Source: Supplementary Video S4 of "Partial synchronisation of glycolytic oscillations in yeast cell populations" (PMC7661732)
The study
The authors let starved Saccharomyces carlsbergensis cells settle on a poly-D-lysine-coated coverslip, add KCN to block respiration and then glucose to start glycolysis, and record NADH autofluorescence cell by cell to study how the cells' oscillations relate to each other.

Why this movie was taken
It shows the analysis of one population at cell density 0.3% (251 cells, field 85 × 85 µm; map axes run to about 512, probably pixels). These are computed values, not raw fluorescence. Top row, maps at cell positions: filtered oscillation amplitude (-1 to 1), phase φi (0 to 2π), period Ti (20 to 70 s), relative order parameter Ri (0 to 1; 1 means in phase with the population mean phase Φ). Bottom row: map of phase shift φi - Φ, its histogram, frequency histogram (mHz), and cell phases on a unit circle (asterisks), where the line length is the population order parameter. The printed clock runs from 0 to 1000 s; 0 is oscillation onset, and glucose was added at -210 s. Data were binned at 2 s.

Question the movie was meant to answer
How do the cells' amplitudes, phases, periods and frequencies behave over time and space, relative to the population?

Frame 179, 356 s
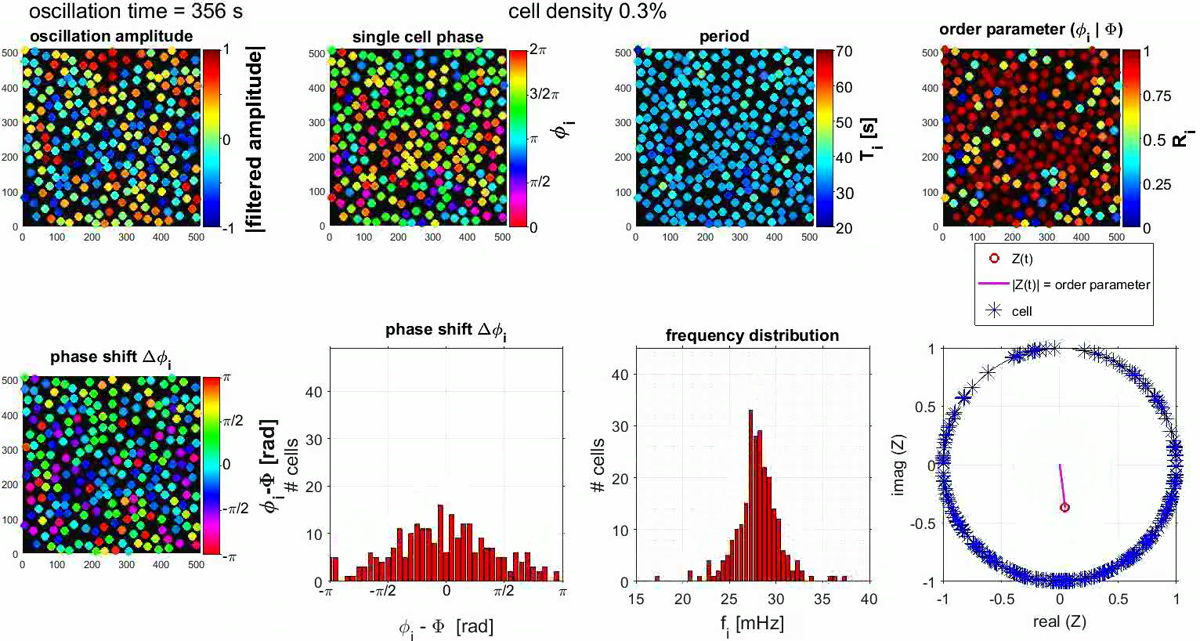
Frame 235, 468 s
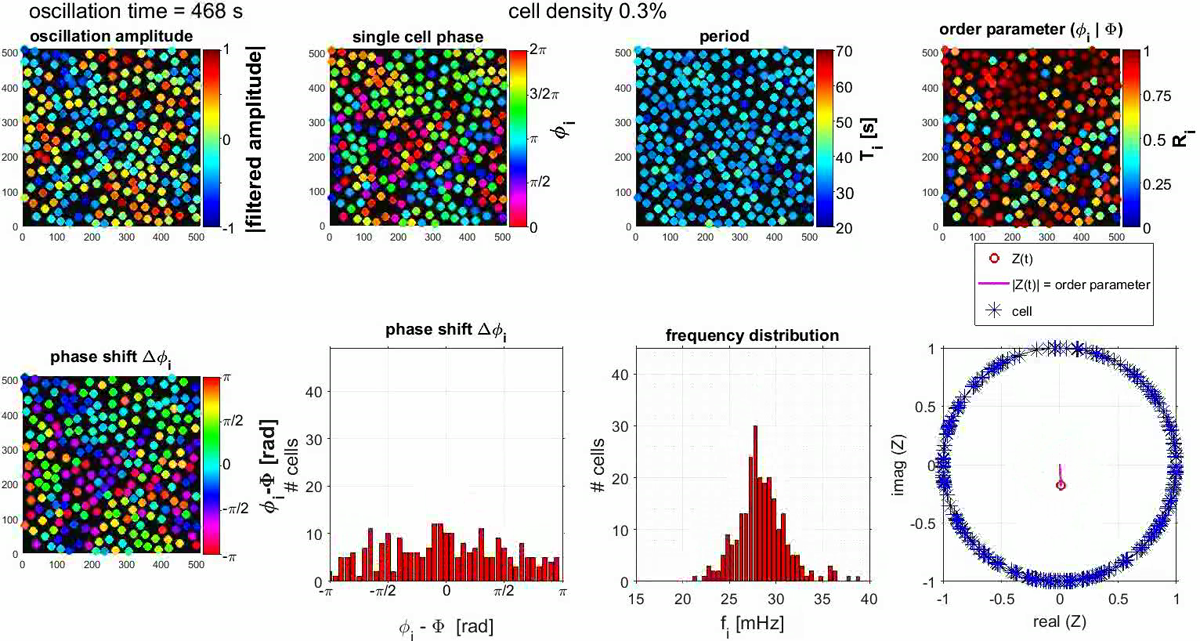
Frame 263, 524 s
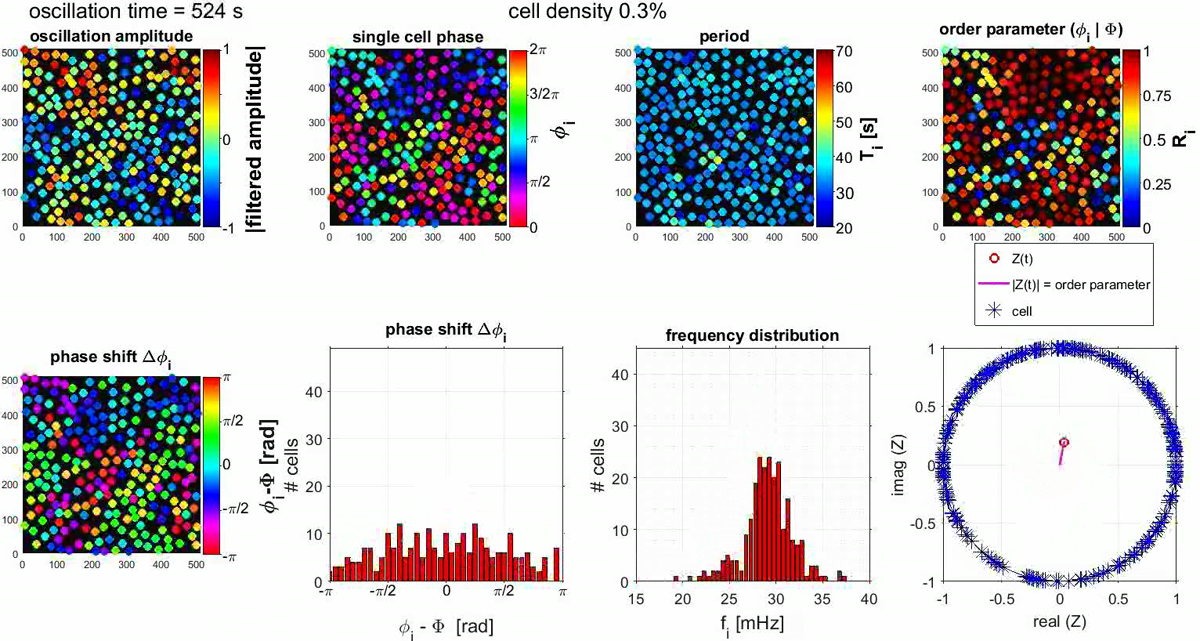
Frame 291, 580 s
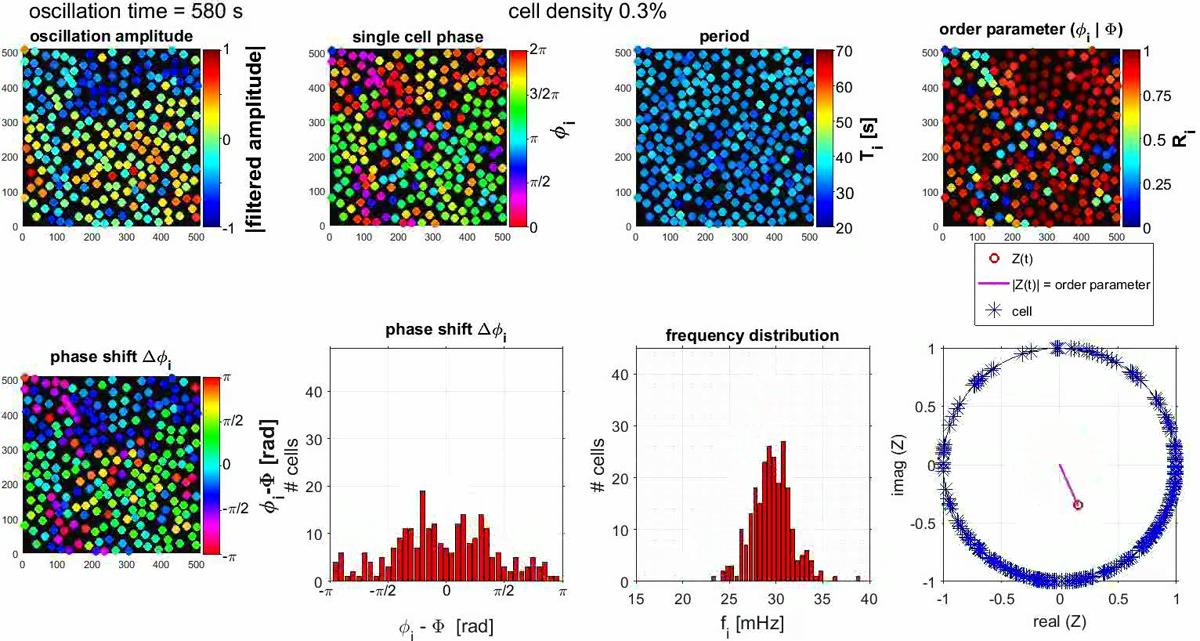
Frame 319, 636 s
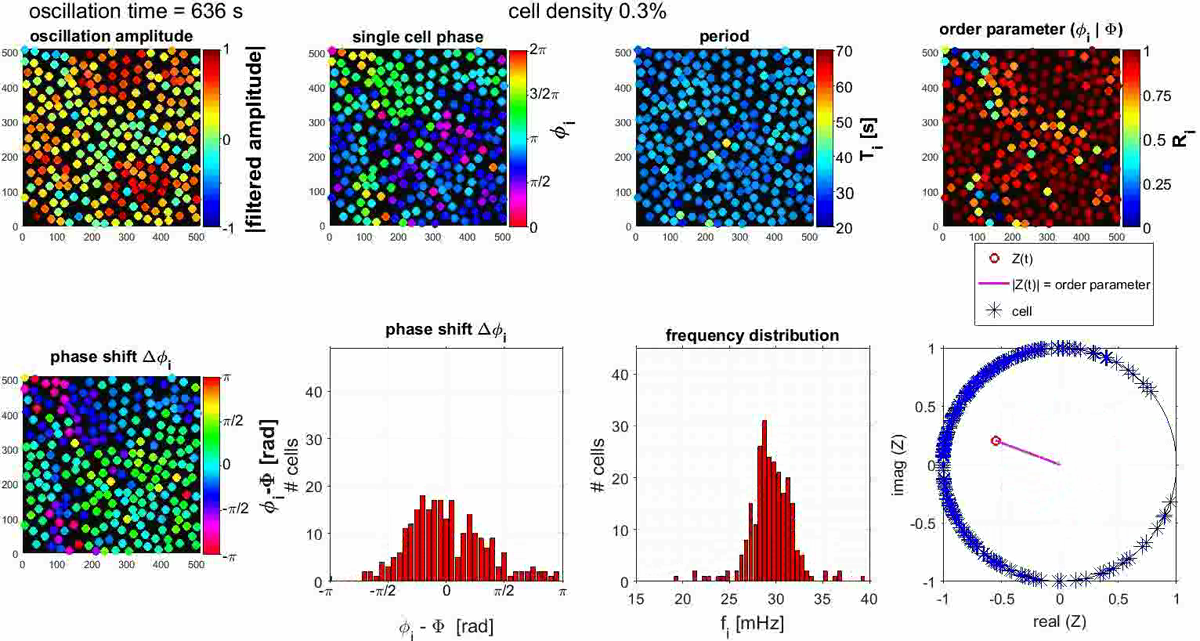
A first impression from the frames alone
One half may slowly lap the other by a full cycle, lingering near alignment: a single phase slip could link the slump, two lobes, resynchronisation, lead reversal and late loosening. The notes treat these as separate episodes, but their readings line up in one direction. The slipping half was roughly opposite to the coherent half near 500 s, then about a quarter cycle behind near 560 s, a fifth at 580 s, a tenth at 636 s, 0.04 at 732 s and near zero by about 820 s. It then led by about 0.05 at 892 s and 0.1 at 968 s. It also ran slightly faster on average during the slump, so it would be gaining continuously. The gap appears to close at several mHz while the halves are far apart, but at well under 1 mHz near alignment. Slow passage near zero is what coupled-oscillator theory expects for weak attraction just too small to lock two groups of different pace. If so, the peak of 0.83 is partly a long passage through alignment, not a stable locked state. The lap does not explain everything, since order also rose inside each half. The slipping half's phase near 468-500 s is poorly defined because its local order was about 0.05.

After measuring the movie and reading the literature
Many yeast cells end one beat apart
As one layer of yeast cells fell out of step and back into step, 112 of 248 cells finished one metabolic beat ahead of another 124, and both kinds occurred in both halves of the picture, so one half did not lap the other as a block although its average phase suggests it.

Yeast cells on glass oscillate in glycolysis with a period near 35 s. Here they drift out of step around 500 s and return by 800 s. The first reader proposed that the lower half of the field slowly lapped the upper half.

What cannot be decided comes first. Coupling was not manipulated, only filtered signals exist, and 'gained' or 'lost' depends on the reference: against the median cell, 62 of 248 cells gain and 113 lose over a quarter cycle.

I recovered 248 single-cell phases, which reproduce the printed order parameter. The movie's phase-shift map turned out to be mirrored against its label; the phase map, dial and amplitude map agree on who leads. The reader's numbers are right: the lower half is about opposite near 500 s, a quarter cycle behind at 560 s, level near 820 s, and 0.09 ahead at 968 s.

The lap does not hold for the half as a unit. About half a cycle of it falls within 30 s, when the lower half's vector passes almost through zero and a mean phase has no meaning. Moving the dividing line or resampling cells turns it on or off. The average lower cell gains only 0.17 cycle by 780 s, then falls back.

Single cells show why. Relative to the population, 124 of 248 cells have no extra turn, 112 have one, 10 two and 2 minus one, and both main groups occur in both halves (48 and 68 below, 76 and 44 above). A second panel gives the same count in 242 of 248 cells; amplitude peaks disagree in 18. Stronger cells show the same split. The sparse population shows it too.

Lingering near alignment is present cell by cell: near 0 mHz just ahead of alignment, 2-3 mHz when far behind, at 580-780 s. The attraction has the wrong sign before 460 s and after 900 s. Some integer splitting is unavoidable: the nearest-integer rule from 520 s predicts 208 of 248 outcomes. Of the 40 misses, 39 went forward, which fits phase advancement but may partly reflect the moving reference. At half level, Adler beats a line after 520 s but not simple relaxation. The late lead is best read as a spatial gradient in fading cells, because 0-turn cells show it alone.

The source paper reports phase advancement, and its Figure 2e shows bands converging. In what I read it does not count turns or explain the dip. Slips are familiar in coupled oscillators, so this is a modest new case. Counting NADH peaks per cell in unfiltered recordings would test it.

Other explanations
1. One half laps the other as a weakly coupled unit (Adler). For: after 520 s Adler fits the half gap better than a straight line (rms 0.018 against 0.030 cycle). Against: a quadratic (0.019) does as well and a relaxing exponential (0.016) better; from 340 s Adler is poor (0.128, coupling of the wrong sign; quadratic 0.084); cells' mean gain is 0.17 cycle and reverses. About 0.07.
2. Ordinary relaxation into partial synchrony with a spatial phase gradient that later drifts through zero. For: the exponential fit; among 0-turn cells alone the bottom-top gap goes from -0.13 at 560 s to +0.09 at 968 s, so the approach and late lead reversal do not need a lap. Likely a contributor; about 0.08 alone.
3. Filter or Hilbert slips in weak cells (14-40 mHz filter). Against: among higher-amplitude cells the branches persist (bottom 31 zero, 43 plus one, 1 plus two of 75; top 38 and 11 of 49). For: amplitude is lower in +1 (0.39) and +2 (0.27) cells than in 0-turn cells (0.47), apparent speeds reach 9 mHz after 900 s, and 15 of 122 cells in the +1 and +2 branches fail the peak-count check. About 0.05 for the main event; high for the last 100 s.
4. Colour or sign misreading. The mirrored shift map could reverse lead and lag for a reader who used it; the phase map, dial and amplitude map agree, so excluded for the numbers here.

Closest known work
PMC7661732 (source, opened) is nearest: same data, partial synchronisation by phase advancement with relative phases converging in Fig. 2e. Left as new: the per-cell count of turns (124, 112, 10, 2 of 248), its presence in both halves, and the mirrored shift map. PMC3439430 (opened by search terms): same strain and set-up, single-cell Hilbert phases and order parameter, loss of synchrony at low density; no slip or turn count in the passages returned. PMC4371117 (opened by search terms): isolated yeast cells entrained by periodic external perturbation; no cell-cell coupling, no turn count in the passages returned. PMC11753501 and PMC3973360 (abstracts only): phase slips in coupled E. coli microwells and in flagella. PMC7984840 (abstract only): resynchronisation in the segmentation clock.

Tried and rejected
Half-level Adler fits from 340 and 200 s (poor, wrong-sign coupling). Other dividing lines (lap appears or vanishes). A spatial sweep of slip times (none; p 0.76 and 0.44). Earlier pace as main cause (AUC 0.65; 0.59 in the bottom half). Shift map as a check: first failed (122 of 248), traced to a mirrored sign, then passed (242 of 248). The histogram panel's sign could not be settled. Shuffled increments with nearest-integer rejoining gave 80 +/- 4 cells at +1 or more, against 92 by the same rule on real data and 122 final; not used as proof because the reference moves. Later re-acceleration cannot be tested: the movie ends at 1000 s, with the gap +0.09 at both 968 and 992 s.

